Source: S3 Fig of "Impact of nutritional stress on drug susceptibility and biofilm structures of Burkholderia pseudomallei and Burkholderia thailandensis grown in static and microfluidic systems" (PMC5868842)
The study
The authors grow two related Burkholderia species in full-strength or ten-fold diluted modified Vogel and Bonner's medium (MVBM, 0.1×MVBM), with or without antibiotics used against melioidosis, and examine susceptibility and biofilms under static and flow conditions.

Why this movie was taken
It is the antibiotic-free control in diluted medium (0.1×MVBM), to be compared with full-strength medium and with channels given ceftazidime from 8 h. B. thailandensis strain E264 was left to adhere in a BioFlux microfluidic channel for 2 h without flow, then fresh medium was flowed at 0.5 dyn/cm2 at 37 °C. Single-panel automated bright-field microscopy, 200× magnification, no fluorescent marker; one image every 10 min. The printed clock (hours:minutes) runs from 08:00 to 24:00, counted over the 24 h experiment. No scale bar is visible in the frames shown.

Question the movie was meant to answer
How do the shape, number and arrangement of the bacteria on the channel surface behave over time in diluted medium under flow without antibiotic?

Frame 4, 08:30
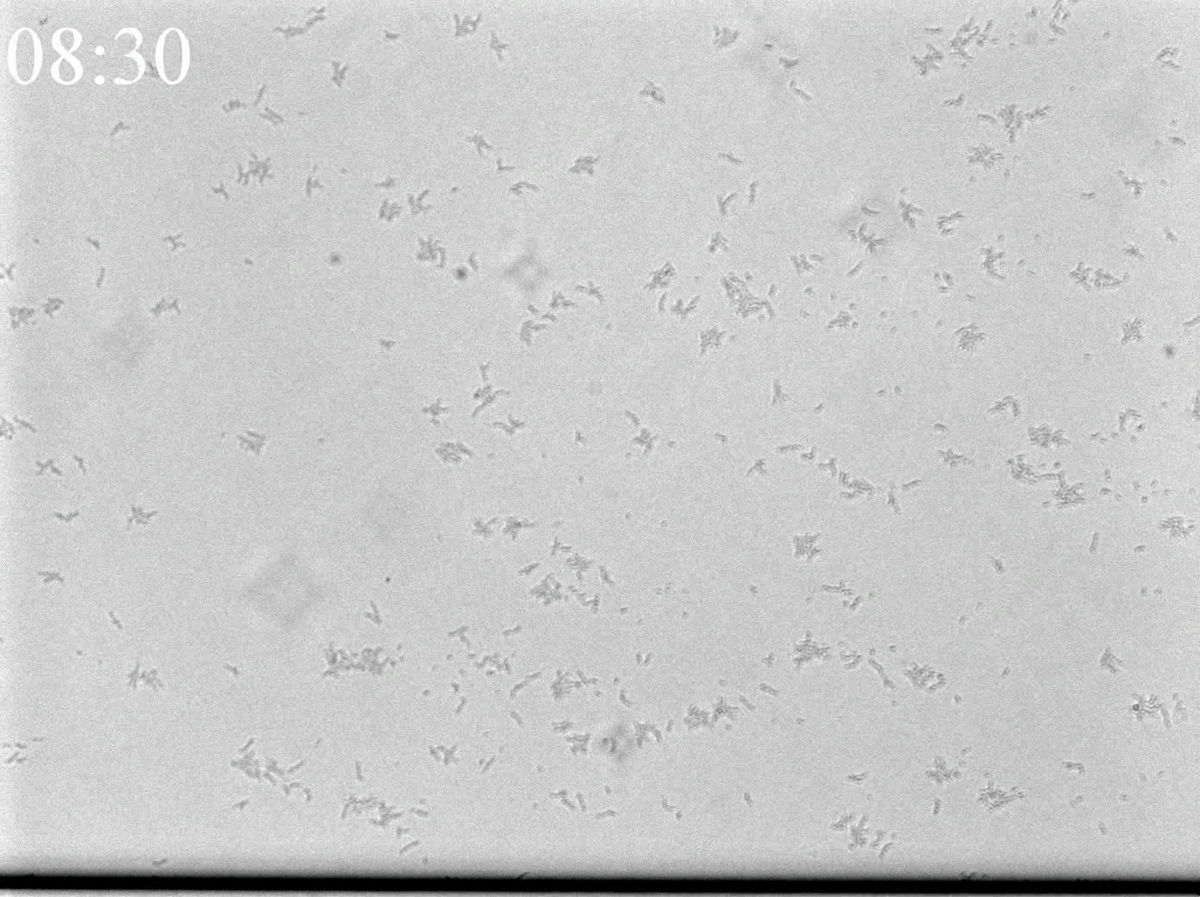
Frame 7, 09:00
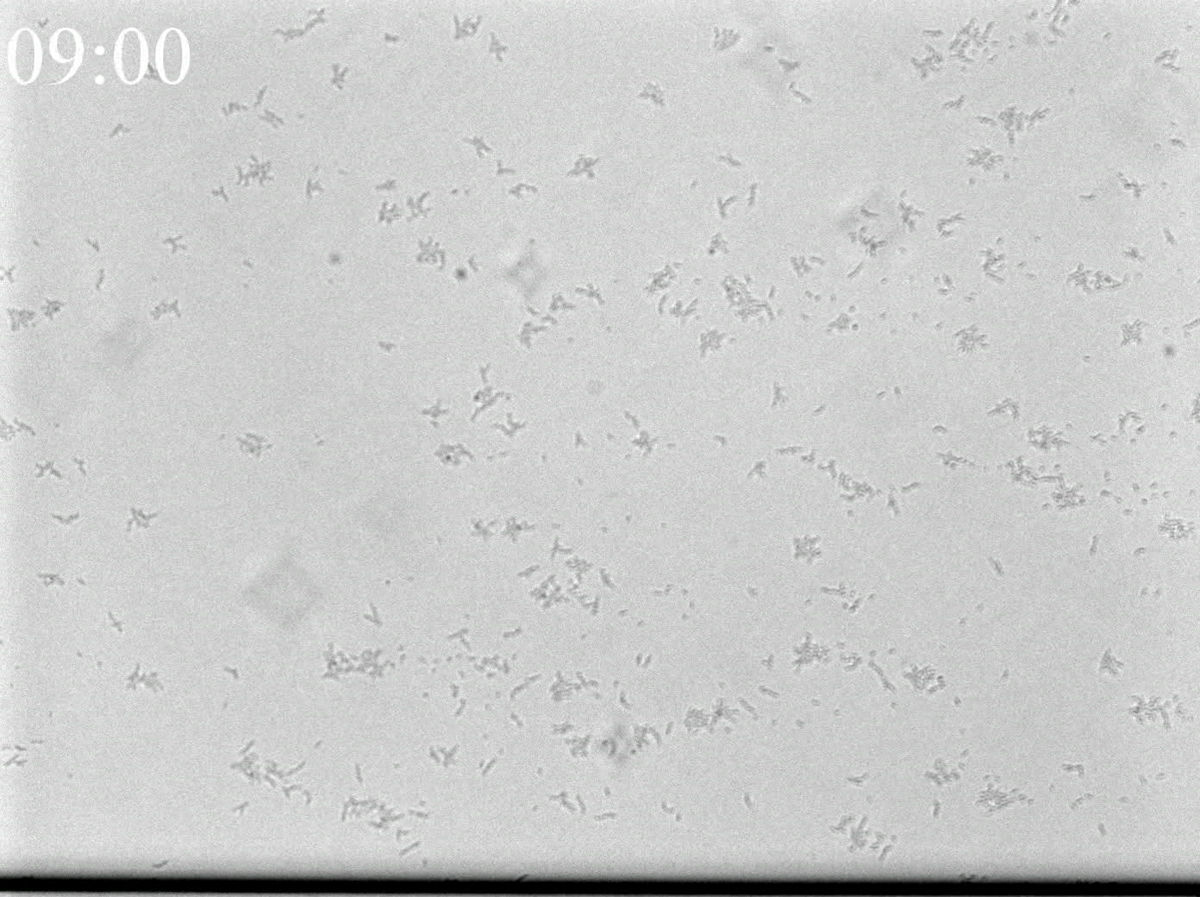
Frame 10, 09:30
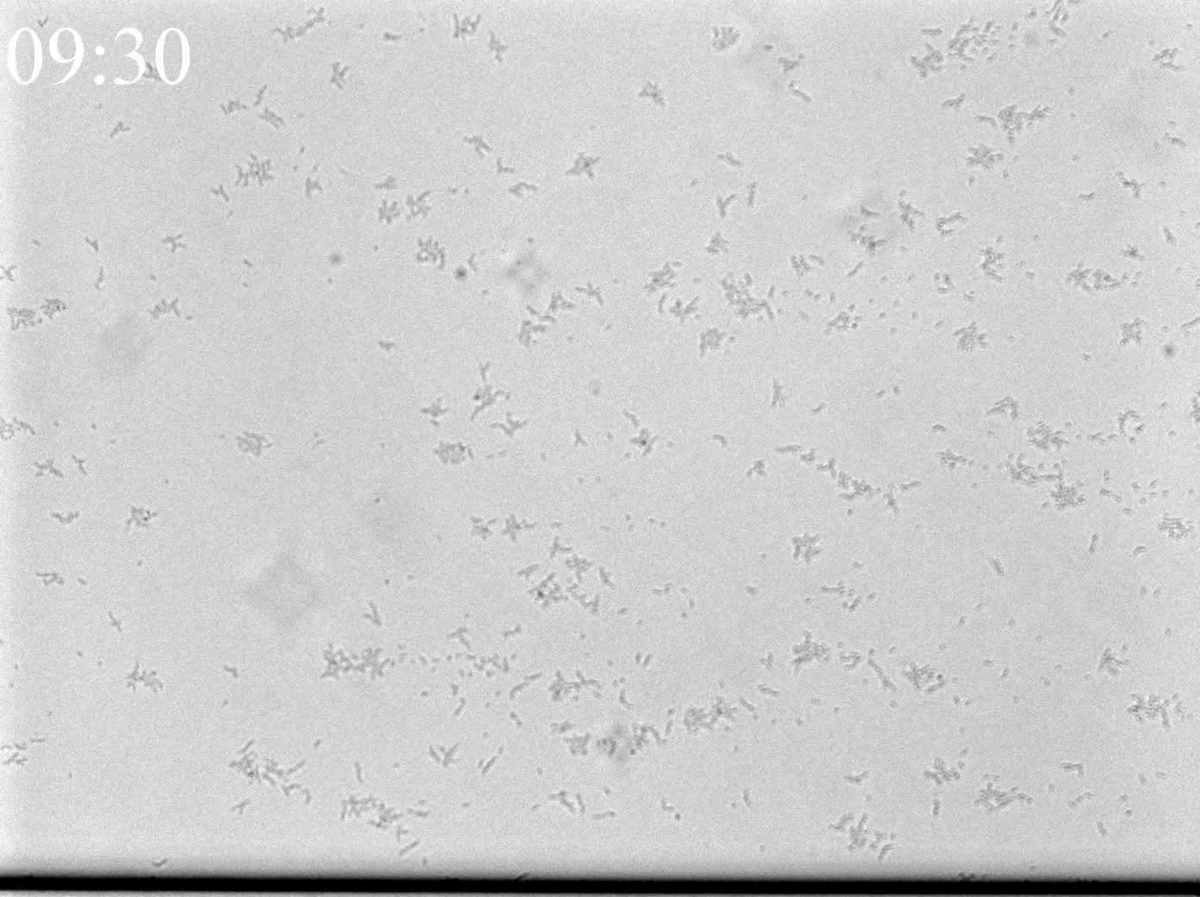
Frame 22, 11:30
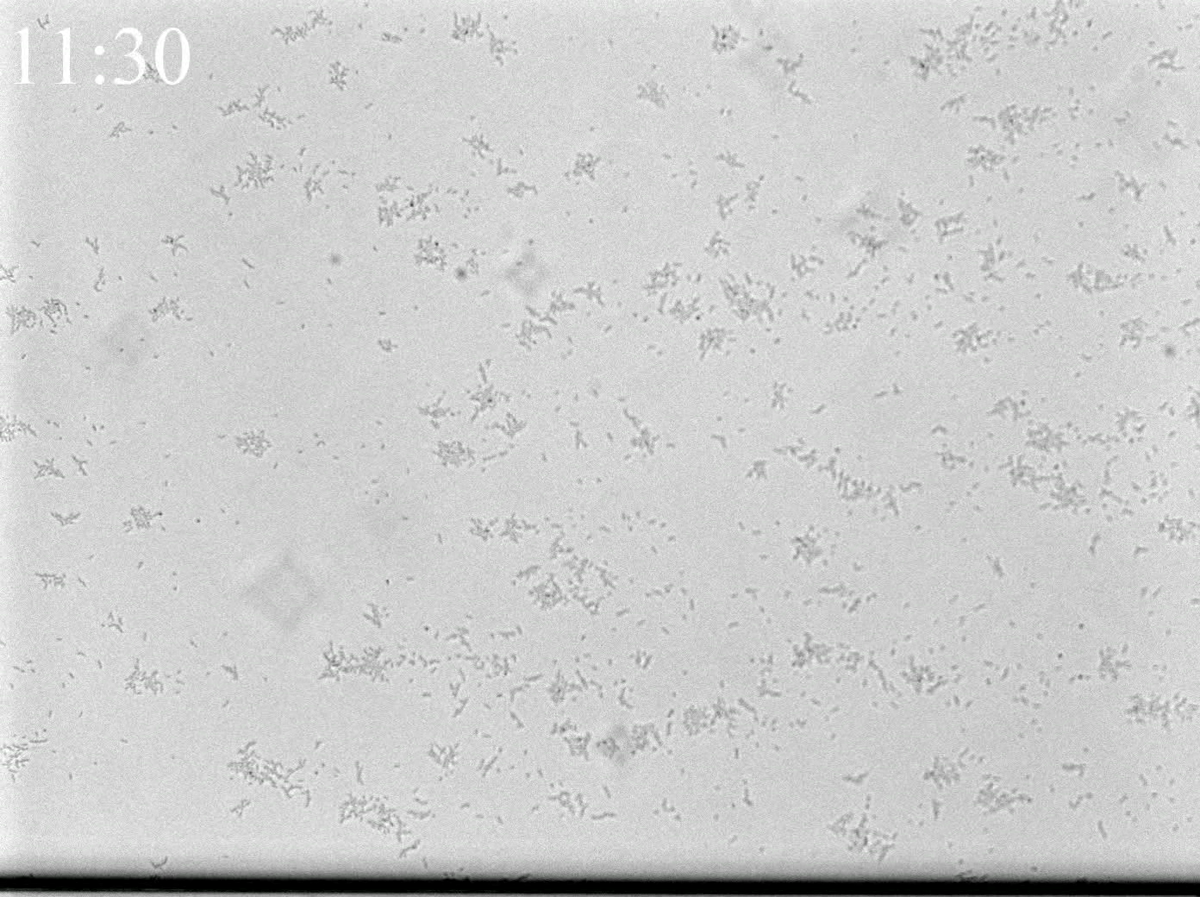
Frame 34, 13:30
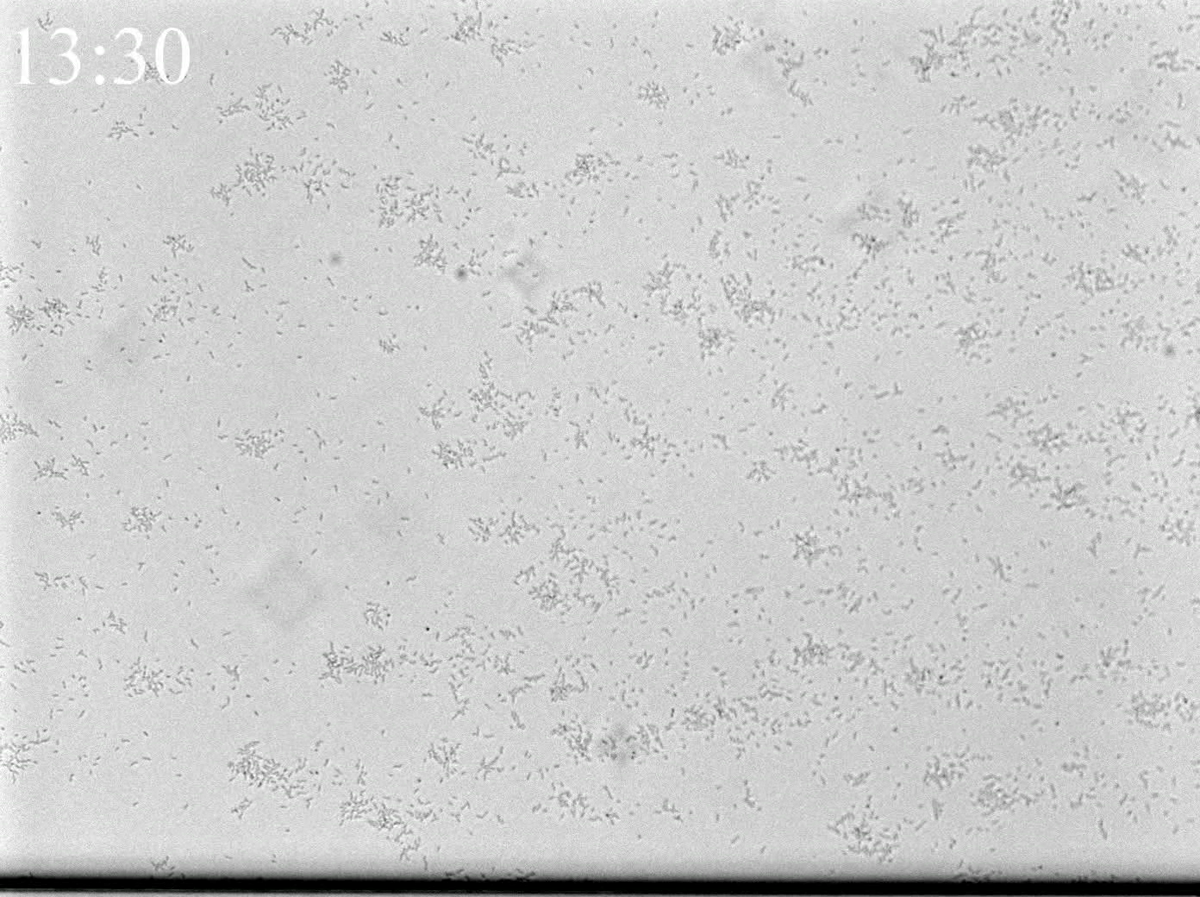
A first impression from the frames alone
Founder clusters barely grow while single cells around them multiply, as if each founder exports most of its daughters. Seen: between 08:30 and 09:30 founder footprints change by under a tenth while the small scattered cells rise by about a quarter per half hour. Up to 13:30 scattered cells roughly double every two hours, while small groups gain about a fifth in area from 09:30 to 11:30 and larger ones gain less. Known: surface-attached rods that keep their daughters should enlarge their cluster at about the division rate. Inference: founders may act as fixed source cells whose daughters mostly leave, rather than as growing microcolonies. This would be an early, continuous form of dispersal before any mature biofilm exists. The alternative is that founders are slow or arrested and the singles come from elsewhere in the channel.

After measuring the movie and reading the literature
Bacterial clusters grow slowly, may seed singles nearby
In one movie of Burkholderia thailandensis in thin medium under flow, the first clusters on the wall grow slowly while single cells land and stick, and early on they land more often on one side of the larger clusters, as if those clusters shed some daughters that settle close by.

What could not be tested comes first. No cell was followed through division and release: frames are 10 min apart, there is no marker, and no effluent, flow direction or second antibiotic-free field is available. Release is therefore an inference.

What is there. From 08:30 to 11:30 scattered single cells rise from 136 to 492, while founder zones gain 27% (106 large) to 46% (70 medium); the large ones then stop gaining. The contrast is real, although medium founders already gain 16% in the first hour.

What the singles do. 'Single cells multiply' is misleading. In frames 5-22, 531 bare-wall sites became occupied, more than the rise in count. About 99% stay for two hours, and 120 isolated newcomers thicken only slowly. Singles accumulate mainly by landing and sticking.

What founders do. They are not arrested, and small ones keep daughters. Isolated founders gain 30-44% in three hours. With ceftazidime, where cells lengthen without separating, small founders gain about 80% by area. That would leave a shortfall of about two-fifths, but skeleton length does not show it, for large founders it depends on the measure, and the channels differ. 'Most daughters leave' is not supported.

Where landings come from. Most fall far from founders, near random expectation. But early landings prefer one side of large clusters: 55 of 87 have more on the right, 18 more on the left, 14 tie. A null preserving the left-right gradient never matched this in 1000 shuffles. Small founders and singles show no significant early preference. The pattern persists to frame 34, then disappears or reverses by frames 35-45, while small objects become right-biased. By lanes, the excess is about one landing in six.

Control. With ceftazidime early landings are few (7-31 per hour against 120-268). Later, 229 landings show no side preference around 63 large objects (20 vs 23), although S3 cut to the same number does. This weighs against simple wake capture and for release by dividing clusters, but it is another channel with other cell shapes; a cruder centroid count there gave a weak late right bias.

Source and literature. Fig 6 shows the pattern and the text calls it 'dispersed bacteria', without counts or mechanism. Early daughter loss is known in Pseudomonas, slow attached growth with re-attachment in E. coli. What remains new is one-sided early settling beside large clusters, in one field of this species. Second-scale lineage imaging would separate release from capture.

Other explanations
1. Landings come mostly from elsewhere in the channel or wells, unrelated to local founders: 25% as sole explanation, but very likely the larger contributor. For: most landings lie >16 px from a founder, near random expectation; landings per hour rise from 120 to 268 in 2 h while total area rises x1.55 in 3 h. Against: one-sided excess, 55 vs 18 of 87 large clusters.
2. Wake capture of passing strangers by large clusters: about 15%, included within rival 1. For: would give the same one-sided pattern. Against: 229 landings around 63 large objects in S4 show none. Not excluded, because S4 is a different channel with different cells and cluster shapes.
3. Founders arrested, exporting nothing: 3%. Against: branching and growth, x1.3-1.45 area.
4. Each founder exports most daughters (the first reader's reading): 7%. Against: small founders keep daughters; without extra blur only 3-9% of them drop >20% in 30 min (9-31% with blur, where noise rises); growth in S4 is only modestly higher (median 0.18/h vs 0.13/h).
5. Threshold, focus, crowding: contributes to the later plateau in area; does not explain the side preference.

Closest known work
Nearest, PMC6615863 (opened in passages): P. aeruginosa lineages tracked on a surface; some families keep both daughters and form microcolonies, others lose one at division, linked to c-di-GMP. Same: daughter loss before mature biofilm, beside founders. Differs: real lineages, another species, and loss is from explorer families, not clusters.
PMC3856045 (opened in passages): Pseudomonas biofilms in microfluidic flow yield planktonic cells continuously; its Figure 5a caption already proposes release while microcolonies are being initiated. Differs: effluent counts, no map of re-settlement.
PMC11263347 (opened in passages): E. coli under flow; many attached cells stop dividing, and upstream reattachment speeds up surface counts at ultra-low shear, late, from second layers.
PMC12124856 and PMC11661271 (not opened, abstracts only): B. thailandensis E264 mixes duplication carriers favoured in biofilm with non-carriers favoured in plankton; untested here.
Left as new: this species and medium, and the one-sided early settling beside large clusters in one field.

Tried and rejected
Grow-and-shed sawtooth in founders: few large drops without blur, no clear cycle. Distance-only enrichment around founders: weak, x1.1-1.5 within 10 px and gone by 13:40. Skeleton length: no deficit for small founders, so the loss estimate is not robust. S1/S2: too crowded. Flow direction could not be read from the movies. Literature searches: checks.

